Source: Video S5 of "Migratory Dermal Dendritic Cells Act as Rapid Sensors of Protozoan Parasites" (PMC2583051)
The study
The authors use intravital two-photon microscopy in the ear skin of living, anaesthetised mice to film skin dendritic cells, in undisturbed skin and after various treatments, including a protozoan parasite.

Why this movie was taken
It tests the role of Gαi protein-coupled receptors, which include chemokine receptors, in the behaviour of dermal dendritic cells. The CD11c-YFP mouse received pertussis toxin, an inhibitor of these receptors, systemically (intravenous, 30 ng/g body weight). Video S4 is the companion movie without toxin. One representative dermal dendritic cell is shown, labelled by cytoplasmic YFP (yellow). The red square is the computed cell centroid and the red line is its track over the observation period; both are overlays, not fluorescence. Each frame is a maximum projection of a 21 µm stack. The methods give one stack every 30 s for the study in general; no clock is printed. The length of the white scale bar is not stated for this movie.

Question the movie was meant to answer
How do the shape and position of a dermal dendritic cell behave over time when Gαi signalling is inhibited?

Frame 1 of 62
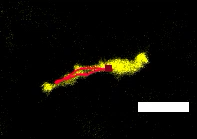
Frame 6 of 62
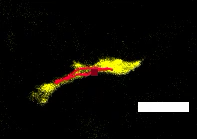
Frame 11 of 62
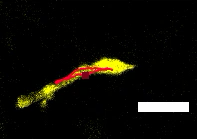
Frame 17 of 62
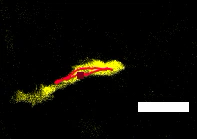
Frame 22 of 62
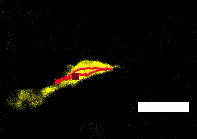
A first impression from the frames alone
One small lateral site sprouts side protrusions repeatedly, whichever part of the cell lies there. Seen: a short side branch stands here in frames 1-7 on the thin process. A small spike rises here again at about frame 20 and a bump at frame 22, now from the front of the body. The large flank lobe comes out here at frames 40-41, and its last stub is resorbed here in frames 54-58. All lie within very roughly a seventh of the initial cell length of each other. The notes treat them as unrelated. Inference: because different parts of the cell occupy the site at different times, the tissue may mark it, for example as a side opening in collagen, an adhesive spot or a local cue. A cue acting through Gαi is less likely if the block worked.

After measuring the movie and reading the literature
Skin immune cell re-sprouts near one spot, unproven
In one skin dendritic cell sliding back and forth under pertussis toxin, four separate side projections arose near the same spot, but projections placed at random along the cell's edge cluster this tightly too often to say that the tissue marks that spot.

The decisive tests are missing or negative. This movie has no collagen, vessel or nerve label, and no second cell crosses the spot. Randomising where protrusions arise along the cell's outline does not show that the site is special.

The movie follows one dermal dendritic cell in a toxin-treated mouse. It slides left along a bent path and returns, its centroid going up to 55 px away and ending 5.4 px from the start. On its upper flank, four separate side-protrusion episodes begin within about 13 px: a branch at frames 1-7, a tuft at 12 that the first reader missed, a spike at 20 with a bump at 22, and a lobe from 40. The place along the cell at onset changes from 0.36 to 0.82 of its length. That coincidence is seen. Noise, drift and the drawn track do not explain it. The stub at 54-58 is the frame-40 lobe withdrawing, so it is not another event.

The four are among 8 upper-flank and 22 total episodes. The cell covers the site in 53-58 of 62 frames. The densest-window test gives p=0.02-0.86, with 1 of 12 settings below 0.05. On the upper side alone it gives 0.05-0.56, none of 9 below 0.05, and the tightest four of eight gives 0.14. Testing only the named site gives 0.038-0.38, or 0.059 on the upper side alone, but it was picked after looking. A lower-margin window holds six episodes, itself not significant. In favour of the reader, 65 of 67 mid-zone upper bump columns before frame 40 lie at the site, a zone also chosen after looking. The scan detects four to six planted events in only 2-8% of trials, so it cannot rule out a mark.

Occupancy and chance are the likeliest account. Tissue geometry is second: the path's sharpest bend, at x=67, is beside the site, but the bend is inferred from the cell. Cause and mechanism are untested.

The S4 cell passes once, and one S3 cell inspected by eye showed no clear return. The paper's Figures 4A and 6B show the same cell and uptake under toxin, not this recurrence. Nearest known work shows dendritic cells sending side protrusions into maze gaps. What is new is a coincidence of four events in one cell.

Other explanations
1. Local tissue geometry (side opening or branch at a path bend) directs the protrusions, about 23%. For: the occupancy-weighted midline bends most at x=67, next to the site at 69-82, and the site is on the outer side of the bend; the right-hand end is also reoccupied late (overlap 0.50 for x>112 between f1-4 and f56-62, none in f26-40); dendritic cells put side protrusions into gaps in mazes. Against: tissue structure is not seen, the bend is taken from the cell itself, the bend peak is at the edge of the site rather than on it, and clustering is not significant.
2. Cell-made memory (residue or remodelled matrix), about 5%. For: path reuse, footprints in other cells. Against: a branch is already present at frame 1; no direct measurement.
3. One persistent thin or out-of-stack attachment seen intermittently, about 5%. For: short gaps (f8-11, f13-19). Against: site box falls to 0-1 yellow pixels at f8-10 and again at f30-35, and it cannot make the broad f40 lobe.
4. Noise, drift or track overlay, about 2% for the whole set: excluded by signal, small background shift, overlay-free counts and the overlay-free Figure 4A panel.
5. Gαi-dependent local cue: disfavoured if the toxin acted; block was not measured in this cell.

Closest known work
Nearest: PMC7265309 (passages read). Same: dendritic cells send side protrusions into available gaps and retract them. Differs: in vitro mazes with designed geometry and a chemokine gradient; no repeated sprouting at one spot in living tissue. What is left as new is only a descriptive coincidence: four episodes at one dermal spot in one toxin-treated cell.
PMC8257581 (passages read): cells retrace ground they visited through footprints; differs: mainly MDCK cells on patterned lines, no side protrusions at a site. PMC4589685 (passages read): collagen alignment guides protrusions; differs: fibrosarcoma cells in gels. PMC12307229 (one passage read; abstract): leukocytes follow or dilate pores. PMC2583051: the source, opened. Titles and openings from 8 literature searches showed no report of recurrent side protrusions at one dermal spot.

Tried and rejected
First segmentation merged the red track into every frame; inpainting then lost the thin process in f1-6 and f9-10; final masks add the track only in f1-17, and an overlay-free pixel count checked that this does not make the bumps. The opened-mask detector in a check missed broad bumps, so a margin top-hat was used for counts. An upper-side scan over 9 settings and a tightest-four-of-eight test were added: neither significant. Bump detection in S4 gave small scattered residues and no recurrence test. No micrometres given: scale bar length for this movie not stated in what I read.

